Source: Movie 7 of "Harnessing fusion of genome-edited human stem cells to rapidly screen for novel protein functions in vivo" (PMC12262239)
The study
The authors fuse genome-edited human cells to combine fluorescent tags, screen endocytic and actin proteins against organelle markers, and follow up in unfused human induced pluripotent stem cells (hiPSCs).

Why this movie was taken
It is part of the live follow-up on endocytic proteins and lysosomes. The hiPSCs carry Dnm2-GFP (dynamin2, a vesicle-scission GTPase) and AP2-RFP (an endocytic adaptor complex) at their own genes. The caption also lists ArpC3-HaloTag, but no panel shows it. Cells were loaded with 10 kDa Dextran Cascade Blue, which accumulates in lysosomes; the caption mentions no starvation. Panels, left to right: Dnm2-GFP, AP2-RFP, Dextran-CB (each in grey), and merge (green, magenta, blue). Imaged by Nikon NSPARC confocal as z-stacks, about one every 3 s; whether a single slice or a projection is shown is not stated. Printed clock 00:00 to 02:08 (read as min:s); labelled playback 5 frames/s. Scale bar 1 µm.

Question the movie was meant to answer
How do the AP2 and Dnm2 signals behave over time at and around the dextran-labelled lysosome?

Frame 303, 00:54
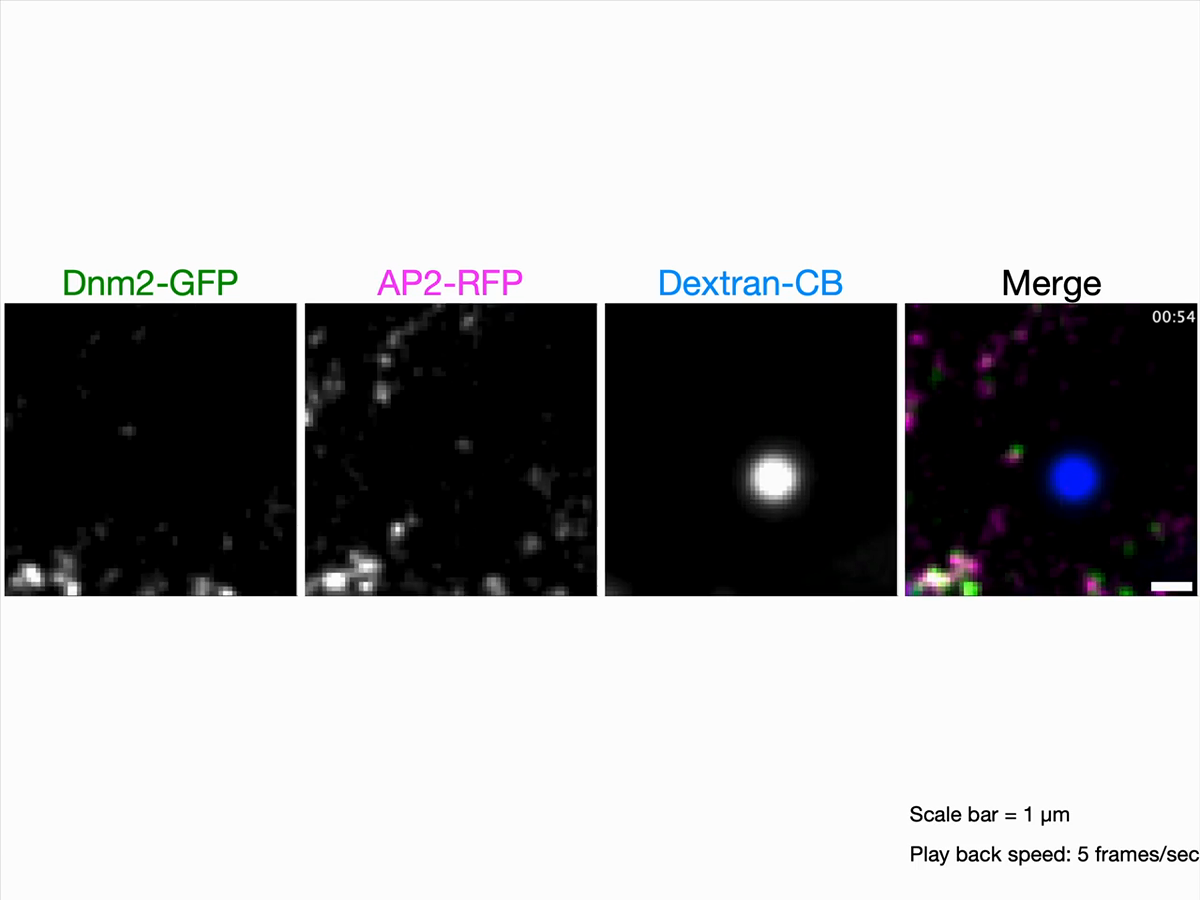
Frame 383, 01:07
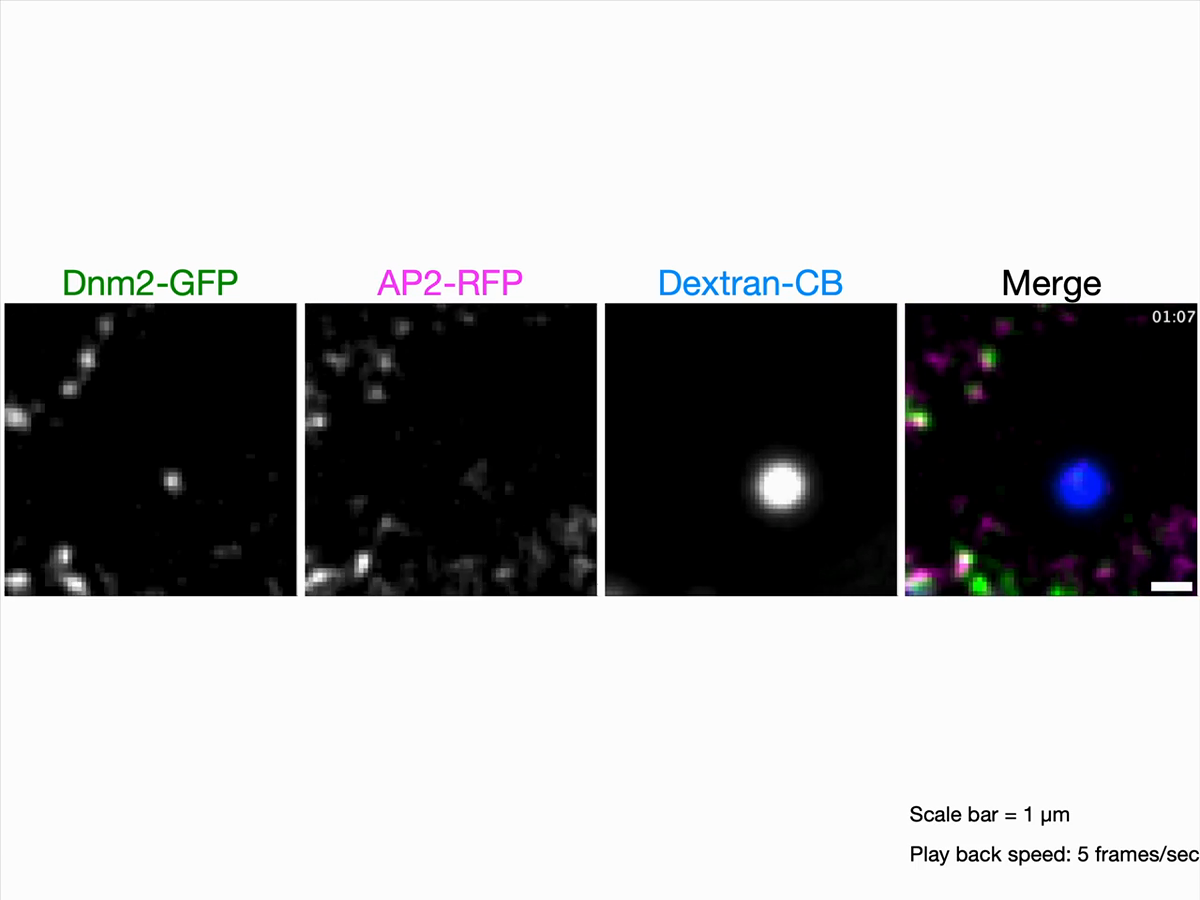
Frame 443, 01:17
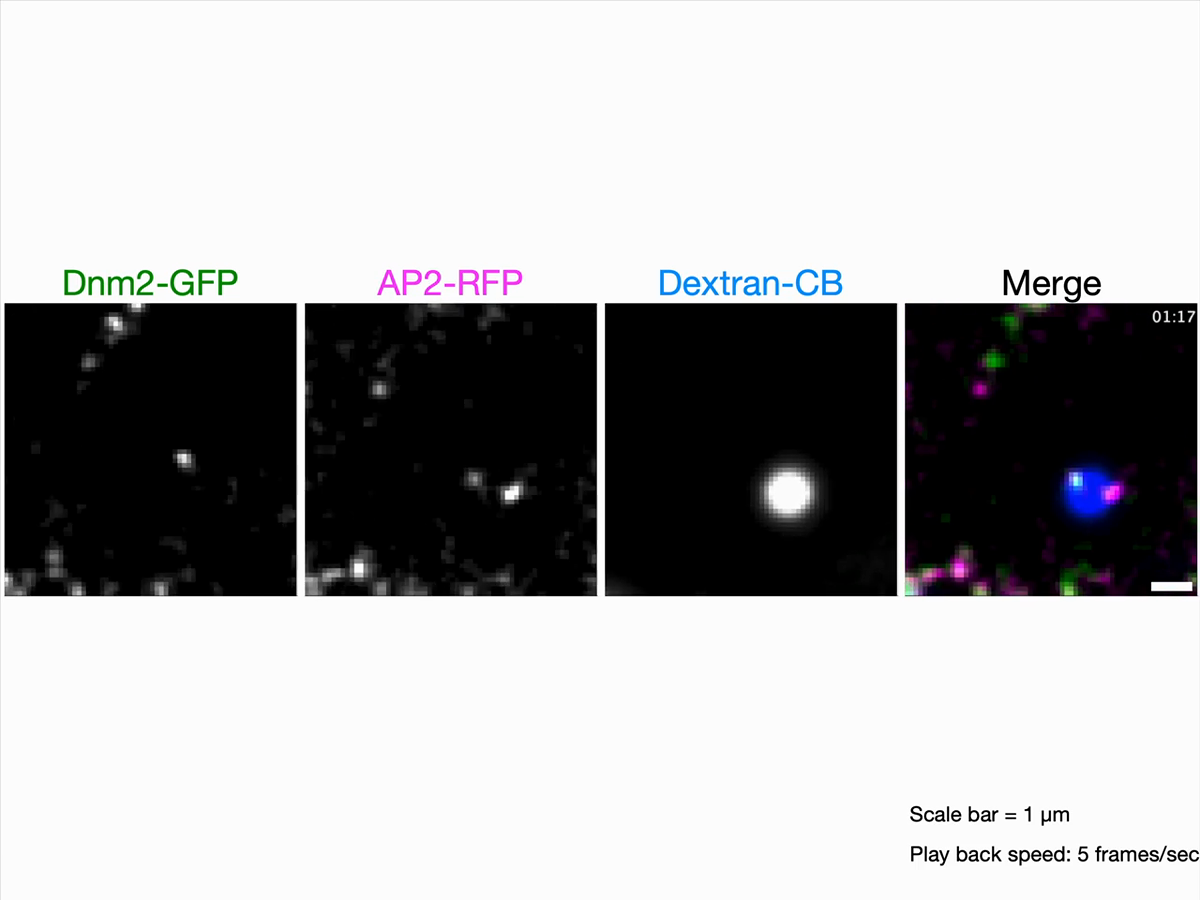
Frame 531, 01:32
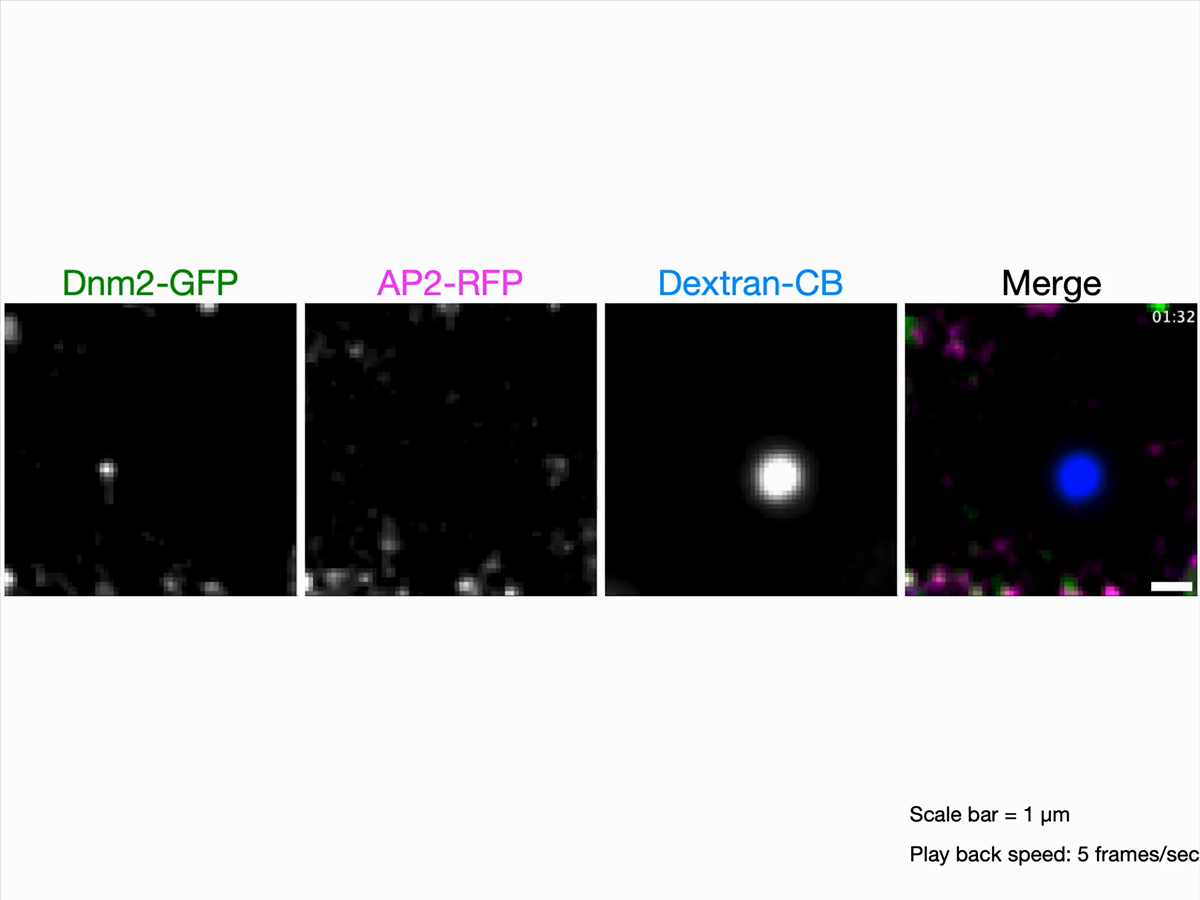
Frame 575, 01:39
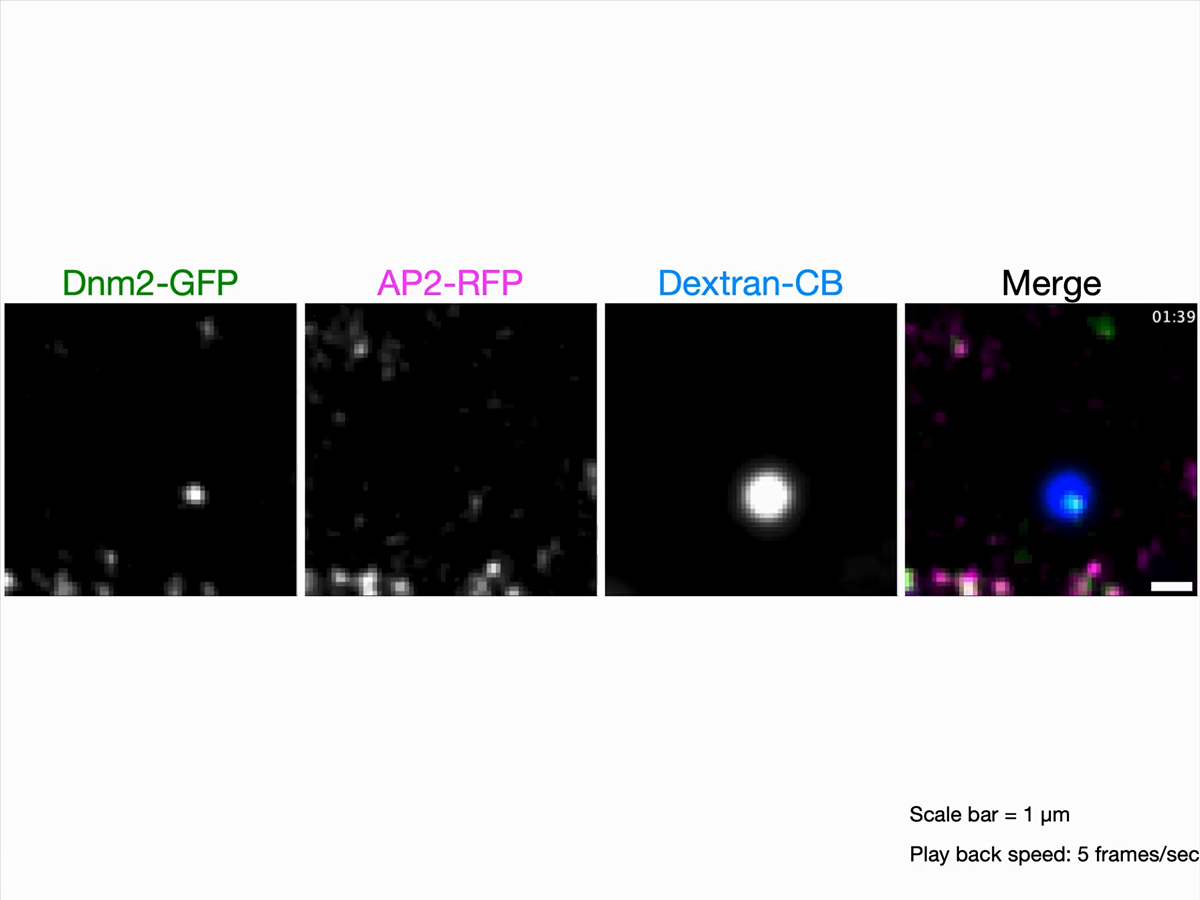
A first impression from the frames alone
A lysosome-associated AP2/Dnm2 site loses AP2 first, then vanishes as a Dnm2-rich mobile punctum appears elsewhere. Frames: both proteins form a compact punctum on the lysosome by 01:08. Dnm2 stays with the organelle for about 14 clock seconds while AP2 fluctuates. By 01:21 the site is Dnm2-bright and AP2-poor. At 01:22 it is gone and a similar Dnm2-rich punctum appears about 3.4 µm from the lysosome's centre, moving outward. Established: coats can shed adaptor around vesicle release, and clathrin and dynamin act in lysosome reformation, mainly described for autolysosomes after starvation. Inference: the sequence could be a coated site on a lysosome maturing and releasing a dextran-free carrier in cells with no stated starvation. A docked carrier departing, or two unrelated puncta, would also fit. The path between positions is unseen and no tubule is resolved.

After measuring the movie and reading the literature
A dynamin spot lingers at a lysosome, then vanishes
A spot carrying two endocytic proteins overlapped a lysosome for 15 time points and disappeared, but the claim that one protein left first rests on a single frame of a single event, and the paper already presents this movie as an example of passing spots that touch lysosomes.

Two things must be said first. The budding idea needs attachment to the lysosome, AP2 leaving before dynamin2, and a continuous path to the departing spot. The path and depth cannot be tested in this file; the AP2 test came out against it, and the attachment test gave no clear support.

The event itself is real, once. The four panels are not synchronised (grey Dnm2 leads the merge by about 8-10 file frames), so I used only the merge. A spot with both proteins appears over two time points, overlaps the lysosome for 15 (01:07-01:21) and is gone at 01:22, when a Dnm2-rich spot lies 3.5 µm from the lysosome centre and moves outward for two steps.

AP2 shows no decline over those 15 points (p=0.32). The AP2-poor state is one frame, the lowest fraction of 15, and a site elsewhere swings as widely. Of three dynamin visits to this lysosome, AP2-first loss fits only this one. Spot and lysosome do not clearly move together: correlated in one axis, not in the other. Still, dynamin occupies the lysosome position in 27% of time points against 3-15% in shifted positions.

Joining the 01:22 spot to the lysosome needs a 2.98 µm jump; other tracked steps are at most 1.21 µm. New bright spots appear in 15 of 128 transitions across the field, but in only 3 in that empty area, so identity is open.

I favour a visitor, at about 60%. In the same movie one spot is seen to come from outside at 01:36, contact the lysosome until 01:41 and leave. For the 01:07 spot no approach is seen, dynamin tends to rise (p=0.054), and AP2 fraction is highest at first, which would suit formation in place. I therefore leave formation with release at about 12% and overlap at another depth at about 25%.

The paper captions Movie 7 as a visitor event and counts visitors as 56% of 36 unstarved events. Fig. 5E matches the later visitor, 01:33-01:42; the 01:07 event is not described in what I read, nor in Fig. S4. Movies 6 and 8 do not repeat the sequence (0 of 2), and Movie 8 has one site with the opposite order. Opened papers on autolysosome reformation share the adaptor or the budding idea but not this sequence.

What remains new is small: an unplotted, longer overlap in a movie the paper already explains.

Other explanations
1. Coat forms on the lysosome, sheds AP2, releases a carrier (first reader): about 12%. For: residence of 15 time points; Dnm2 tending to rise; highest AP2 fraction first and lowest last; a Dnm2-rich spot seen next. Against: no AP2 trend; no tubule and no dextran seen in the departing spot, although dextran can show tubules in these cells (Fig. S4C); the jump is over twice any other step measured.
2. Overlap at another depth, no contact: about 25%. For: thin slice likely, no membrane marker, no clear co-motion. Against: 14-15 consecutive time points and 27% occupancy against 3-15% in shifted discs.
3. Other, including artefact: about 3%. The panel offset is real but does not make the event in the merge. Bottom-strip red and green both fall, with no steady change in ratio.
Separate question, the 01:22 spot: unrelated, about 60%. For: 15 of 128 transitions bring a new bright Dnm2 spot more than 1 µm from any earlier one. Against: in the empty upper-right area only 3 of 128 do, this one included, though that area was chosen afterwards.

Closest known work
PMC12262239 (source, opened) is nearest: same movie and proteins, reported as visitors. What is left: only that this movie holds an earlier, longer overlap (15 time points) not shown in Fig. 5E; no new mechanism. PMC7773396 (opened): AP-2/clathrin on autolysosomes and reformation tubules; same adaptor, but autophagy, muscle, no AP2/Dnm2 order at one site in the passages read; cites Schulze 2013 (dynamin 2 and autolysosomal tubules, not opened). PMC6697732 (opened): actin at clathrin buds on autolysosomes after starvation; same budding idea, no AP2/Dnm2 timing in passages read. PMC8186482 (opened): kiss-and-run and tethering between late endosomes and lysosomes; similar transient contact, no AP2 or dynamin in passages returned. PMC3062526 (abstract opening only): endocytic protein timing at the plasma membrane. Searches: checks.

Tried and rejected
Grey panels: rejected, Dnm2 is offset from the merge. AP2-loss trend: none. Other visits in Movie 7: at 00:46-00:49 Dnm2 falls (78 to 42) while AP2 rises (77 to 145) in the neighbourhood; the 01:36 visitor is AP2-poor throughout (fraction 0.13-0.39 over 01:36-01:41), so it does not lose AP2 first. Differential bleaching: no steady change in bottom-strip ratio, but the AP2 fraction of bright Dnm2 spots falls across the movie (median 0.64, 0.44, 0.18), so late AP2-poor spots are weak evidence for any mechanism. Linking by speed: jump exceeds other steps. Co-motion: not clear. My first draft said the spot follows the lysosome; that was too strong and is withdrawn. Movies 6 and 8: Movie 6 has recurring Dnm2 at the rim with brief AP2, no departing carrier found; Movie 8 has Dnm2 fading (142 to 37, frames 321-353) while AP2 persists or recurs to frame 543. Their crops are small, so absence is weak evidence.

